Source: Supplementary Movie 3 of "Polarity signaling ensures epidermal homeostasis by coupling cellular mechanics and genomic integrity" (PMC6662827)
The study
The authors compare primary keratinocytes isolated from the epidermis of newborn control mice and of mice lacking Par3 in the epidermis. They ask how Par3 and actomyosin contractility relate to cell mechanics, cell division and cell fate.

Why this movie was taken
It belongs to a set of six, control and Par3-knockout cells each given vehicle (DMSO), Calyculin A or the Rho activator CN03. This one shows control cells (Par3 intact) in Calyculin A, a phosphatase inhibitor used at a low dose (1 nM) to enhance myosin activity, added 1 h before imaging. Cells had been switched to high calcium for 24 h to induce cell-cell contacts. All cells express H2B-GFP, a fluorescent histone that labels chromatin, shown in grey; cell outlines are not labelled. Single panel, widefield microscope, 20x objective, 37 °C. One frame every 10 min; the printed clock runs from 0 to 800 min. Scale bar 50 µm.

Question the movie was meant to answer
How do nuclei and chromosomes look and behave over time, including through any cell divisions, in control keratinocytes under Calyculin A?

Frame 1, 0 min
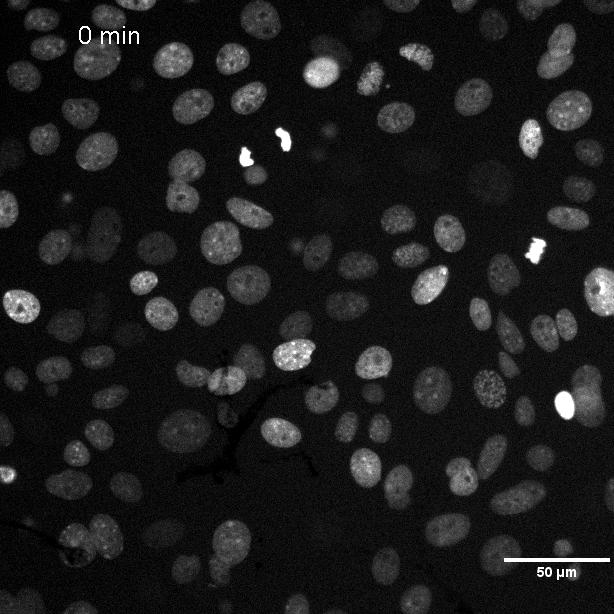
These are primary mouse keratinocytes, 24 h into high calcium, which lets cadherin-based junctions form and links each cell's actomyosin to its neighbours'. Myosin II normally tenses the cortex, helps cells round for mitosis and drives cytokinesis, while phosphatases dephosphorylate its light chain to limit that force. Low-dose Calyculin A inhibits PP1 and PP2A, so contractility should rise in these Par3-intact cells. Because those phosphatases also act on mitotic proteins, any division defect need not come from myosin alone. H2B-GFP reports only chromatin, so junctions, cortex and tension must be inferred.

After about an hour in drug, most cells are in interphase, with smooth oval nuclei, dark nucleoli and the bright heterochromatin foci typical of mouse cells. The population is still cycling: one cell holds its chromosomes in a compact, ragged-edged plate, in prometaphase or metaphase, and another has separated two condensed masses by roughly 20 µm, consistent with late anaphase or telophase. A nucleus with coarsely granular chromatin is probably entering prophase. Another granular nucleus already has a small chromatin body beside it, perhaps a micronucleus. One small nucleus (about 13 by 9 µm) saturates the detector, so its texture is hidden; it may be pyknotic or simply express much reporter. Large, faint nuclei overlapping others suggest some stratification, probably differentiating cells.

A dark branched cell with a dim nucleus lies among the keratinocytes, probably a pigmented melanocyte; its arm crosses one bright nucleus as a dark bar.

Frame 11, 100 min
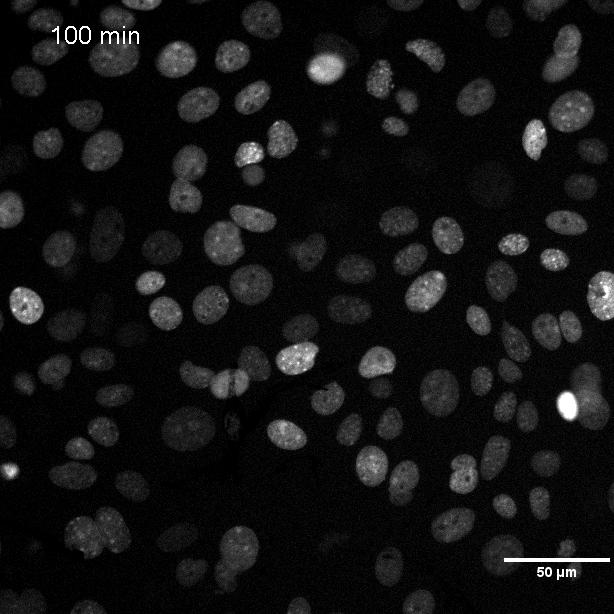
Keratinocytes are passing through mitosis efficiently in Calyculin A. Five divisions reach two separate chromatin masses: the anaphase/telophase pair, the plate seen earlier, which is apart by 10 min, and three nuclei that were still intact at the start. The coarsely granular nucleus was indeed in prophase: its chromosomes form a ragged cluster by 10 min, align by 30 min and are apart at 40 min. Another cell goes from condensed chromosomes at 30 min, through a plate at 50–60 min, to separated sets at 70 min. This pace suggests that spindles capture chromosomes and satisfy the assembly checkpoint without long arrest.

Daughter chromatin then decondenses into small oval nuclei over tens of minutes. Because mitotic exit needs PP1 and PP2A to reverse Cdk1 phosphorylation, enough phosphatase activity probably remains at this dose. No obvious lagging chromosomes appear, though brief defects could be missed, and cytokinesis remains unseen without membrane label. The small saturated nucleus keeps its size without dividing or fragmenting, which neither proves nor excludes pyknosis.

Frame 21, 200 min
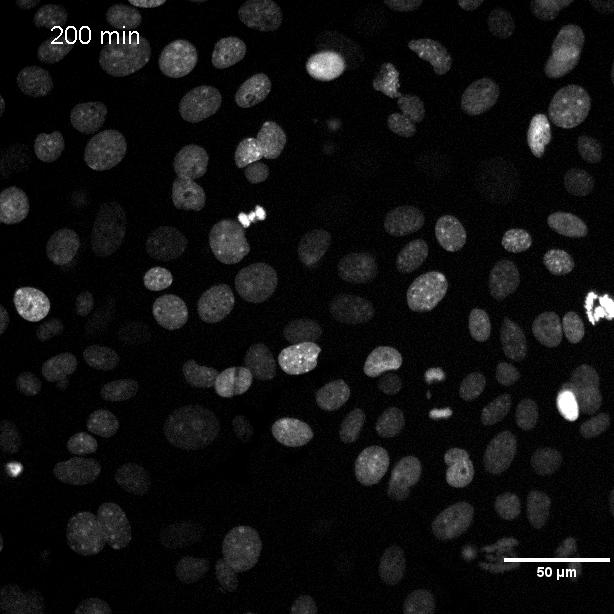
Control keratinocytes keep entering and leaving mitosis in Calyculin A, but one division now shows a possible segregation error. A large nucleus develops condensing chromatin by 130 min, a ragged prometaphase cluster at 150 and a metaphase plate from 170; by 200 its sets are about 18 µm apart with a small chromatin body between them. This is the first likely lagging chromosome or fragment, perhaps from a faulty kinetochore attachment. One case cannot be assigned to the drug, to raised contractility or to background error.

Other cells complete segregation. One moves from prophase at 120 min to separated sets at 150 and two small, decondensing nuclei by 200. A dim nucleus behind the saturated one condenses at 150–170 and has parted by 180, one set lying clear and the other probably hidden by that nucleus. Mitotic entry continues: two bright nuclei go from granular chromatin at 180–190 to condensed chromosomes at 200, and a large dim nucleus, granular at 190, has coarse condensed chromosomes at 200. By contrast, the granular nucleus that began with a small body beside it shrinks and becomes irregular without forming a plate, possibly stressed or dying.

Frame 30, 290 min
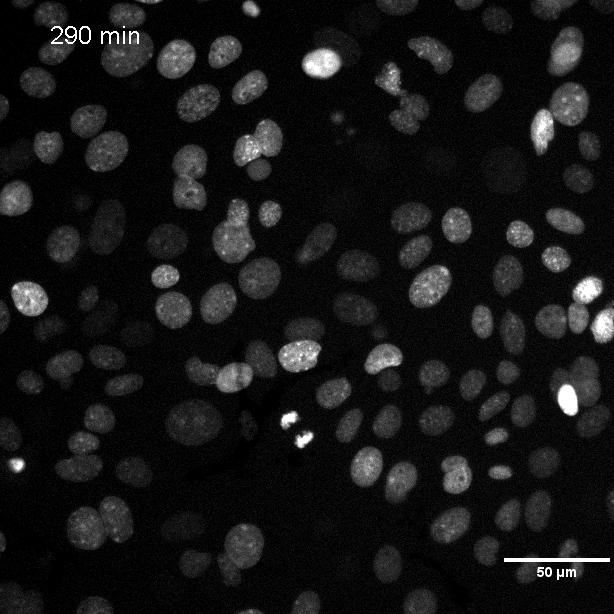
Mitosis keeps running to completion in these Par3-intact cells, and the suspected segregation error now has a lasting consequence. As its daughters decondense by 220 min, a small chromatin body sits beside one of them and is still there at 290, probably a micronucleus: a lagging chromosome or fragment that formed its own envelope. It remains the only such body whose origin was seen, so its cause is unresolved.

Five other cells separate their chromosomes. The two bright ones that had condensed by 200 min reach anaphase by 230 and 250; the slower holds a plate from 220 to 240. The large dim nucleus that was in prophase at 190 takes longest: its chromosomes form a thick, ragged plate at 210–230, tighten by 240 and part only at 270, about 80 min after condensation began. The checkpoint may have waited for late attachments, so this is a delay rather than an arrest. Two later cells go from prophase-like granular chromatin at 240 to separated sets by 280 and 290, and one of them has a ragged plate at 260 yet shows no obvious laggard. Reforming nuclei suggest that PP1/PP2A activity still suffices for mitotic exit. The saturated nucleus does not fragment, and most neighbours remain in interphase.

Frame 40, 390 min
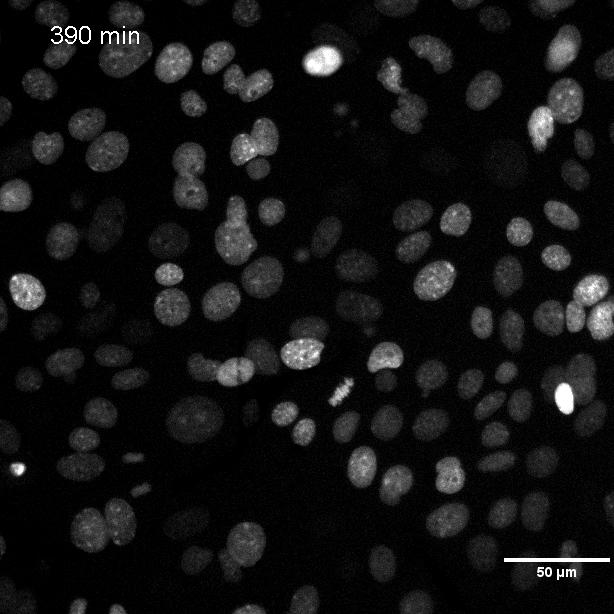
Mitosis stays mostly fast and orderly in these Par3-intact cells, which argues against a strong block from this Calyculin A dose. The clearest case has coarse chromatin at 290 min, distinct condensed threads at 310, a prometaphase cluster at 320 and a plate at 330 with one piece outside it, drawn in by 340. By 360 its sets are apart, perpendicular to the plate, as expected if the spindle pulls sister chromatids toward opposite poles. Both daughters are decondensing by 390, with no obvious persistent laggard.

A dim nucleus goes from ragged chromosomes at 360 to two sets about 16 µm apart at 390. Another cell forms a prometaphase cluster by 360 and has a slightly uneven plate at 390, still awaiting anaphase. A cell cut by the field edge is condensed from 310 to 370 and has two separated sets at 380, about 70 min after condensing, so its alignment was probably slower.

The anaphase pair from 290 has rebuilt smooth nuclei, further evidence of working mitotic exit. The saturated nucleus remains unchanged, and most interphase nuclei barely change.

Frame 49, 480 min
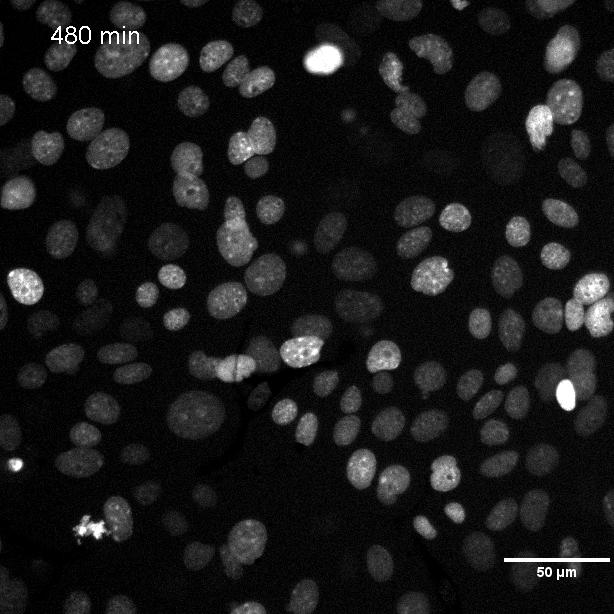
Keratinocytes continue to assemble working spindles in Calyculin A, and four more divisions segregate their chromosomes with no obvious laggard. The uneven plate from 390 min resolves by 400, so it was only finishing alignment. A granular prophase-like nucleus condenses into a prometaphase cluster by 420, forms a plate by 440 and is in anaphase at 450. A dim neighbour keeps the same schedule, from a ragged ring to separated sets in about 30 min. Daughter nuclei then decondense, consistent with continued phosphatase activity.

One spindle probably reorients: its chromosomes form an open ring at 430, look like an edge-on plate at 440–450 and a rosette at 460, as if the plate had tipped face-on, yet its two sets lie apart in the field at 470. Cortical pulling on astral microtubules could drive such turning.

A large nucleus with a continuous outline at 460 has coarse, threadlike chromatin at 470 and scattered condensed clumps at 480. That sequence favours prophase followed by prometaphase with unaligned chromosomes over apoptotic fragmentation. A bright interphase nucleus is notched from about 430–440 and lobed by 480 without condensing, so stress or envelope deformation fits better than mitotic entry.

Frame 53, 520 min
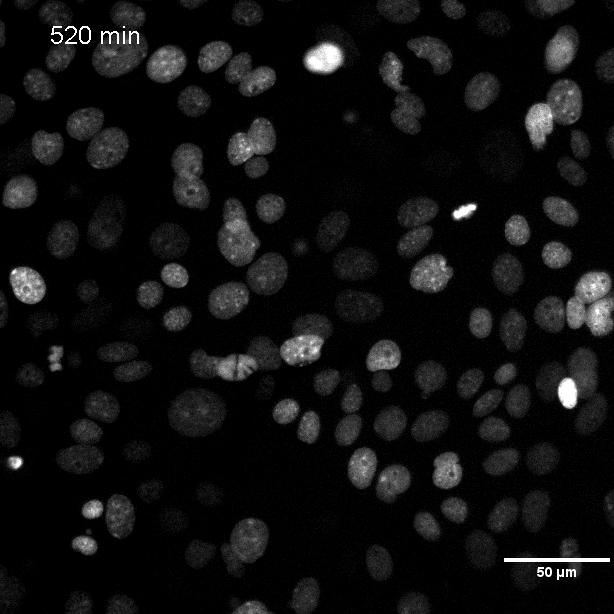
The scattered clumps at 480 min belong to a living cell in prometaphase, so apoptosis is ruled out. Its chromosomes still point outward as arms at 490, yet by 500 they form two compact sets about 15 µm apart. A small chromatin body lies between them and by 520 sits against one daughter while both decondense. This is the second likely lagging chromosome or fragment, perhaps from an attachment too faulty to correct but not enough to hold the spindle checkpoint. It may become a micronucleus. Two cases without a control comparison still cannot implicate Calyculin A.

Two other cells enter mitosis promptly. One goes from granular prophase chromatin at 490–500 to a cluster at 510 and a plate at 520; a dimmer cell, threadlike at 500, holds a rough plate by 520, so congression remains fast. Earlier daughters keep enlarging and decondensing.

The bright interphase nucleus with a dark bar gains more bars while its outline stays oval. These are probably arms of the dark branched cell, a likely pigmented melanocyte, crossing the nucleus rather than folds in its envelope: the bar was continuous with an arm outside the nucleus at the start, and that cell now touches its lower edge.

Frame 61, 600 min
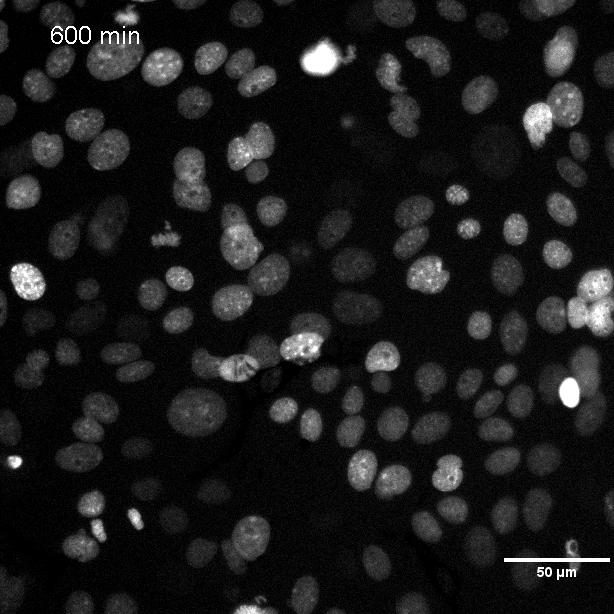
Mitosis continues on schedule in these Par3-intact cells, with Calyculin A blocking neither entry nor exit. Both plates from 520 min separate by 530, and their daughters are rounding into small nuclei by 550. Another nucleus, coarsely granular at 550, holds a rough plate with scattered chromosomes at 560, still looks ragged at 570–580 and has two sets by 590. The checkpoint probably held anaphase until those stragglers attached; I see no obvious laggard afterward. In the neighbouring division, the small chromatin body stays against one daughter, consistent with a micronucleus.

A large dim nucleus behind a very bright one turns granular at 560 and condenses into a ragged mass by 570–590; at 600 a curved set lies clear of the bright nucleus, so this is a partly hidden mitosis rather than fragmentation. Three more cells have condensed chromosomes at 600, one with a plate and a few chromosomes outside it, and a bright nucleus has turned coarsely granular.

One lobe of a small two-lobed nucleus hollows from 580 into a bright ring by 600, without a preceding prophase texture, which favours apoptotic condensation over a rosette seen end-on. The dark-barred nucleus stays oval and uncondensed, as expected if its bars are overlying melanocyte arms.

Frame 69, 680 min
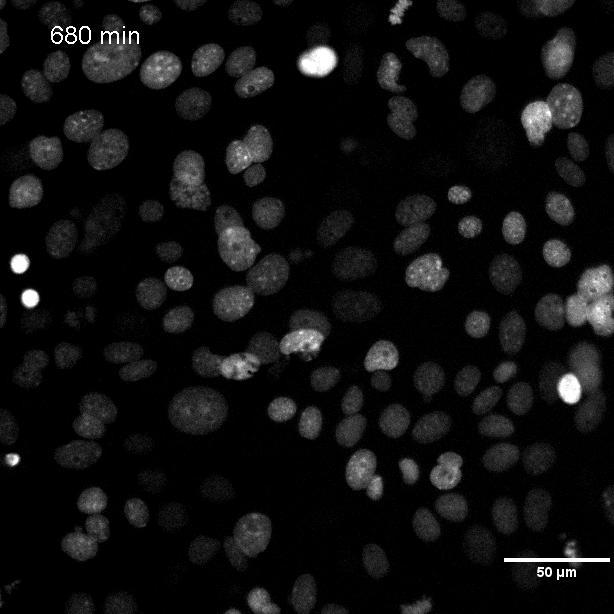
Mitosis still runs at full pace in these Par3-intact cells, and stragglers are captured before anaphase. The plate with chromosomes outside it at 600 min still has one off-plate piece at 610, tightens by 620 and separates cleanly by 640, as expected if the spindle checkpoint waits for late attachments. The granular bright nucleus was in prophase: it holds a plate with an outlying piece at 630, tightens by 640 and forms two compact sets by 660. Another nucleus, intact at 610, is a chromosome rosette at 630, an edge-on plate at 640–650 and two sets by 660, so its spindle probably turned. None leaves an obvious laggard.

The condensed chromatin beside the very bright nucleus was a neighbour in mitosis: its second set emerges at 610 and two faint, decondensing nuclei now flank the bright one. The small ring instead collapses by 650 into compact clumps, with no daughters, favouring apoptosis. New entries continue: one cell at the field edge holds a ragged plate, another nucleus is coarsening as in prophase, and a dim one has become scattered clumps, probably prometaphase, though fragmentation is possible.

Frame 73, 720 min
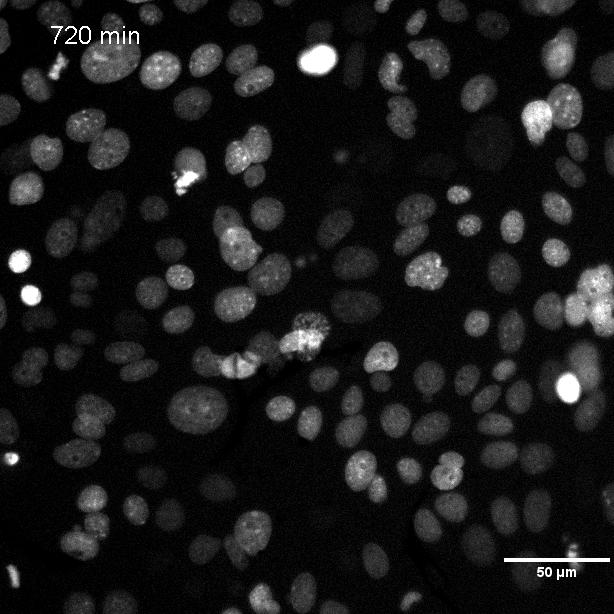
Dividing keratinocytes still align and separate their chromosomes promptly in Calyculin A. The dim scattered clumps at 680 min were prometaphase, not fragmentation: they form a plate by 690, part perpendicular to it by 700, and are two small, decondensing daughter nuclei by 720. The ragged plate at the upper field edge also splits by 700, with no obvious laggard.

The coarsening nucleus was in prophase. Its chromosomes become threadlike by 690, then a tangled cluster by 700, suggesting envelope breakdown and spindle capture; a rough plate with protruding chromatin remains at 720. Another nucleus is coarsely condensed at 710 and already plate-like at 720, so congression is fast. A nucleus overlapping a bright neighbour now shows granular prophase chromatin.

The collapsed ring persists as two compact bright bodies with a fainter one beside them, strengthening the apoptotic reading. The bright barred nucleus keeps a dark bar and stays oval without condensing; similar dark notches now cut the lower edge of its bright neighbour, where the dark branched cell passes. Overlying pigmented arms therefore explain these marks better than envelope folding by actomyosin.

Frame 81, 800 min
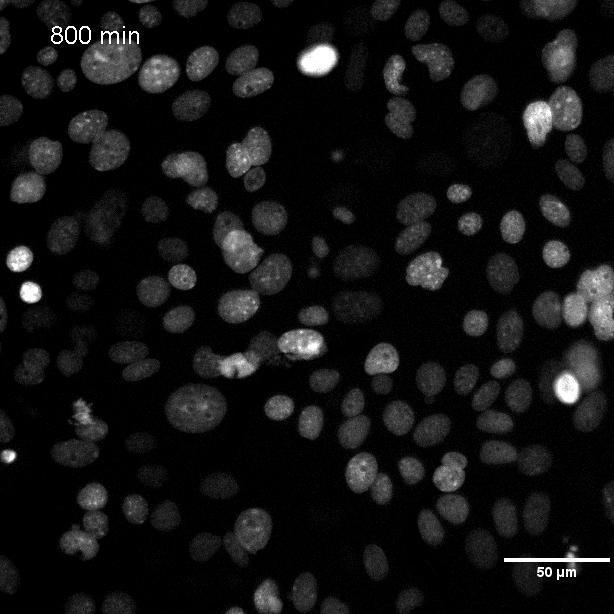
Par3-intact keratinocytes are still dividing promptly as the movie ends, about 14 h into Calyculin A. The protruding chromosomes on the rough plate are drawn in by 730 min and its sets are apart by 740, so late alignment again precedes anaphase; the other plate from 720 also parts by 740. The granular nucleus over the bright neighbour was in prophase: it condenses by 730 and splits by 760, although that neighbour hides one daughter. Another nucleus, intact at 720, is granular at 750, a ragged cluster at 760 with small pieces outside it, a tight plate at 780 and two sets by 790, with daughters about 17 µm apart at 800. The faint rounded body beside one daughter was already drifting near this cell before it divided, so it is not a laggard; its origin is unknown.

Earlier daughters enlarge and decondense, so mitotic exit still works, and another nucleus has become a ragged prometaphase cluster by 790–800. The barred bright nucleus loses some of its dark bars without condensing, which fits melanocyte arms shifting across it. Only two divisions left suspected segregation errors, and without controls neither can be assigned to drug or contractility.

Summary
Epidermal keratinocytes renew by mitosis. Spindles align condensed chromosomes, a checkpoint holds anaphase until they attach, and phosphatases then help rebuild interphase nuclei. In Calyculin A, these Par3-intact cells divided from the first frame (anaphase pair and plate at 0 min) to the last (a ragged prometaphase cluster at 800 min, about 14 h into drug). In cells followed through, prophase-like chromatin usually gave way to separated sets within 30–60 min; the slowest took about 70–80 min (190–270 and 310–380). Plates with unaligned chromosomes (560–580, 600–620, 630–640 and 720–730 min) tightened before anaphase, as expected of a working checkpoint. Daughters decondensed and enlarged over tens of minutes, so enough PP1/PP2A activity probably remained for mitotic exit. Two divisions left a chromatin body between the sets (200 and 500 min), which then stayed beside a daughter. One small lobed nucleus hollowed into a ring at 580–610 min and collapsed into small bodies, probably by apoptosis. Most interphase nuclei stayed oval, though a few became irregular or lobed.

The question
The movie answers the descriptive question clearly. Control nuclei under Calyculin A are mostly smooth and oval, and chromosomes condense, align, separate and decondense without a lasting arrest in any cell I followed. The division at 310–390 and the late ones at 680–800 show this best. The two suspected segregation errors (200 and 500 min) are exceptions. It answers only partly what the drug does. In the companion vehicle movie of control cells, about ten divisions are visible, against roughly three dozen here in a field with slightly more nuclei, and one of those ten also leaves chromatin bodies beside its daughters. The errors are therefore not peculiar to Calyculin A, and one field each cannot establish a rate. Myosin activity, cortical tension, rounding, cytokinesis and cell fate are unlabelled, and a role for Par3 needs the knockout movies.

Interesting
Chromatin bodies left by the two suspect divisions remain beside daughters, the first to 800 min. Lagging chromosomes and fragments are known to form micronuclei at mitotic exit [PMC6505630], so they are probably micronuclei; I am moderately sure. Another nucleus had such a body at 0 min, origin unseen. Kinetochore, lamin and γH2AX staining, with error counts across all six conditions, would test origin and drug dependence.

Division did not visibly slacken, although in confluent HaCaT keratinocytes actomyosin activity restrains proliferation [PMC5390311]. Perhaps this dose raised contractility little, or these cells were already committed to divide; phospho-myosin and EdU measurements would help.

One bright interphase nucleus becomes lobed after about 430 min and stays so to 800. Actomyosin could be deforming its envelope, but I am unsure; lamin and F-actin imaging with blebbistatin would help. Dark bars on another bright nucleus are probably not folds. They run into a dark branched cell with its own nucleus, and the vehicle movie has similar cells. These are probably melanocytes, which are pigmented and dendritic [PMC10703177]; brightfield images would settle it.

The small, very bright nucleus saturates the detector, never fragments and enlarges from about 95 to 120 µm². That weakens the case for pyknosis; high reporter expression is as likely. Shorter exposures, caspase-3 and a viability dye would discriminate.

